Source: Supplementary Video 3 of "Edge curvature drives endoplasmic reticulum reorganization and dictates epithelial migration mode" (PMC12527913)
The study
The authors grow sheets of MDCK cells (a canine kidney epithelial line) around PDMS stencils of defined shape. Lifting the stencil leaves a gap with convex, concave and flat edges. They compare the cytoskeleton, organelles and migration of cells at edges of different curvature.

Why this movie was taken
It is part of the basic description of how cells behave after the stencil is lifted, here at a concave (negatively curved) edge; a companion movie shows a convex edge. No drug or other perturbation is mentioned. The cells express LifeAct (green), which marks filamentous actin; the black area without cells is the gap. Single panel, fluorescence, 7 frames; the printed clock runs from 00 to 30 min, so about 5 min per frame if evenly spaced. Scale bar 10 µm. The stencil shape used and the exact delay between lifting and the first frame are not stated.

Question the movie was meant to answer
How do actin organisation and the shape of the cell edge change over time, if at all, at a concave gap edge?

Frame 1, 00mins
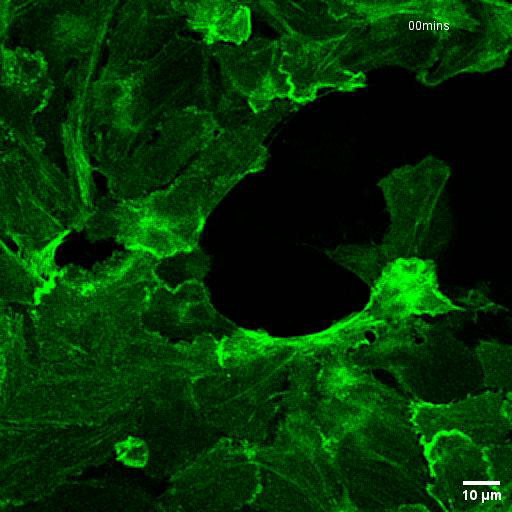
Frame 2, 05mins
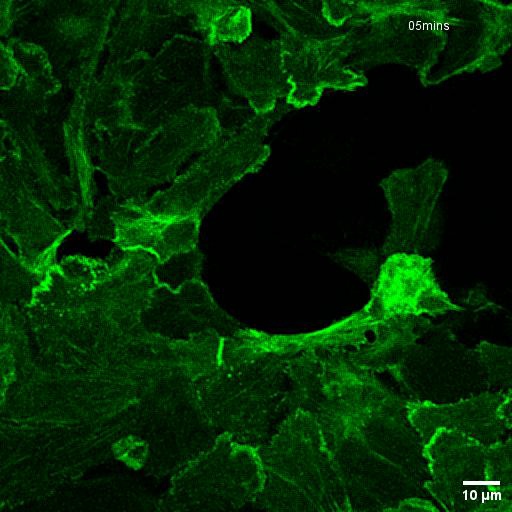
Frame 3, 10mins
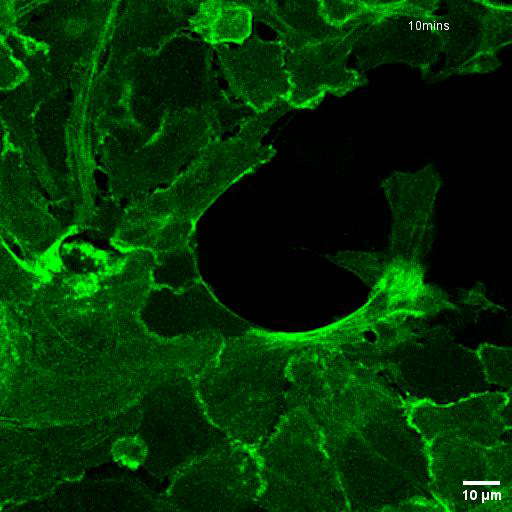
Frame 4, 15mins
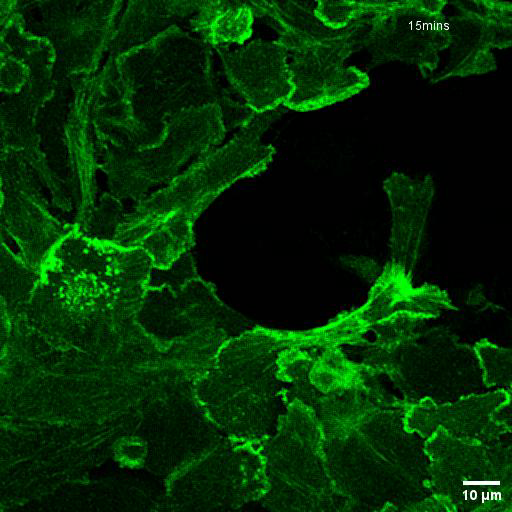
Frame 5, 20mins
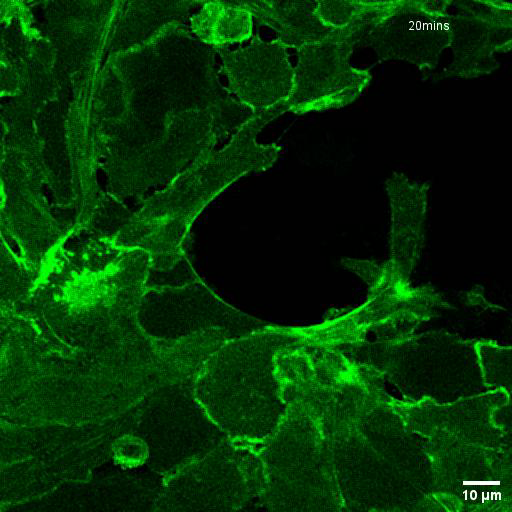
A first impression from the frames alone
A cell-scale hole closes within about 15 min, and its site then becomes a punctate actin field and finally a radiating actin patch. Seen: an open dark hole about 17 µm wide at 0 min is bounded by bright jagged actin. It shrinks by 5 min, is nearly filled at 10 min under a thick crescent with puncta, becomes a field of bright puncta at 15 min, and is a dense patch with radiating filaments at 20-30 min. Known: epithelial holes can close by crawling or by a purse string, and actin puncta can be microvilli, podosome-like adhesions or endocytic patches. Inference: actin may not disassemble after closure but reorganise at the seal, for example into a new apical brush or a ventral podosome-like or aster structure. The small hole closes fast while the large concave bay barely advances in the same sheet and time, which gives an internal comparison of closure at different gap sizes. Focus drift could produce part of the puncta-to-aster sequence.

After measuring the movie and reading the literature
Small hole closes; bright actin gathers behind it
In one movie of a kidney-cell sheet, a single cell-sized hole filled in within 15 minutes, almost entirely from one side, and over the next minutes a bright actin patch built up about 10 µm behind the closing edge rather than at the seal; what causes the patch was not tested.

This is one event in one movie, in one focal plane with one actin marker. No test of mechanism, and none of whether the actin is on the top or bottom of the cell, can be run on it.

What is seen: behind the concave edge is a gap about 18 µm wide, as dark as the cell-free area at 0 and 5 min. Its area goes from 97 to 63 to 12 µm2 and is zero by 15 min. The lower front advances 0.4-0.7 µm/min; the top is still and the right edge moves in by less than 2 µm. The front is a bright jagged rim with a dim lamella. This resembles crawling by one cell, not a tightening ring. Dark specks return at the top at 25-30 min. Hole closure recurs in 0 of 2 other usable movies.

The first reader put the later actin at the seal. Instead, spots are present in the lower cell from 0 min, and the final patch lies about 10 µm from the hole's centre with under a fifth of its bright pixels in the former hole. The patch does brighten relative to controls, 1.6 to 2.7-fold, though one of 38 sheet tiles brightens as much.

The punctate stage is mixed. Granularity follows sharpness in control regions (r=0.94, and 0.89 without the 15 min frame), so focus contributes. But none of 38 tiles shows the patch's 1.86-fold jump at 15 min (maximum 1.34), so something local is also there. Radiating filaments are not confirmed: a score that finds drawn asters of moderate strength finds none here, although faint rays could escape it.

The cause is inferred. In the convex movie a cell spreading with no hole develops a bright centre, and a fixed CK666 image in Extended Data Fig. 6a has bright actin patches away from any hole. These suggest patches need no seal. But the convex cell has no puncta peak and does gain a radial score, unlike our patch, so they may not be the same structure.

The source paper uses this movie for the bay; Extended Data Fig. 1c shows the hole in passing and I found no text on it. Most of the peer review file was unreadable to my tools. The nearest known result is endothelial lamellipodia filling small gaps and then protruding over the filled space. Left as new is only an off-seal patch, seen once. Verdict: ordinary closure, a real but misplaced patch, and an unproven sequence.

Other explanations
1. Focus alone (about 10%). FOR: r=0.94, 0.89 without frame 4. AGAINST: 0 of 38 tiles match the patch's 15 min granularity; brightness rises; blur that reproduces the late patch over-smooths a control. A height change confined to this cell is untested, and fine structure reacts most to focus.
2. Apical microvilli or a collapsing dorsal ruffle (about 25%). FOR: ring-like rim at 5-10 min; dotted surface and curled ruffles in Video 4. AGAINST: the rim's upper arc is the advancing front. Untested without z.
3. Podosome-like or aster structure at the seal (about 5%). FOR: discrete spots. AGAINST: 10 µm off the seal, spots precede closure, no radial score rise. The same kind of structure away from the seal is not excluded.
4. Purse string (about 5%). FOR: bright left border; small inward move of the right edge. AGAINST: top edge static, jagged rim.
5. Dark area already covered by a low-actin or out-of-plane cell (about 10%). FOR: LifeAct only. AGAINST: as dark as the cell-free gap.
6. Basal sealing under an extruding cell (about 7%). Untestable in one plane.
These address different parts of the event and need not sum to one.

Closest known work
PMC4320108 (opened), the nearest: endothelial lamellipodia fill a small gap between cells and many small local protrusions then form over the filled space. Same: small gap closed by lamellipodia, continuing actin activity afterwards. Differs: thrombin, endothelium, and protrusions over the filled space rather than a patch about 10 µm behind it. LEFT AS NEW: only the off-seal, lasting actin accumulation after closure, n=1.
PMC7810754 (opened): MDCK basal sealing under dying cells by Rac-driven lamellipodia in about 30 min. Same cell line and scale; differs in extrusion, and no patch in the passages read.
PMC4510701 (opened): MDCK stencil gaps, crawling and purse string by curvature and size; suggests small gaps may mainly use purse string, which this one case does not resemble.
PMC6917489 (opened): Arp2/3 foci and filaments interconvert after B-cell spreading; immune synapse.
PMC5708734 (opened): LifeAct cortical actin nodes, submicron.
PMC5481797, PMC4289068 (not opened): circular dorsal ruffles as actin waves.

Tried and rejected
Measurements against my own reading: no puncta peak in the Video 4 spreading cell; no rise in radial score in the main patch although the Video 4 cell's rises; 0 of 38 tiles reach the 15 min granularity, which weakens my first view that focus explains most of the punctate look; one of 38 tiles brightens more than the patch; right edge of the hole also moves slightly. Rejected: global blur as full explanation; fixed 97th-percentile patch mask before 20 min, because it mixes in the rim. Corrected: Video 7's dark area was not present from the start, it opens during the movie. Hole against bay as a test of gap size: bay area only 2291 to 2240 µm2 in a fixed box, but geometry, edge and cells all differ. A second bright patch near (400,290) at a retracting fibre is not a clean control.

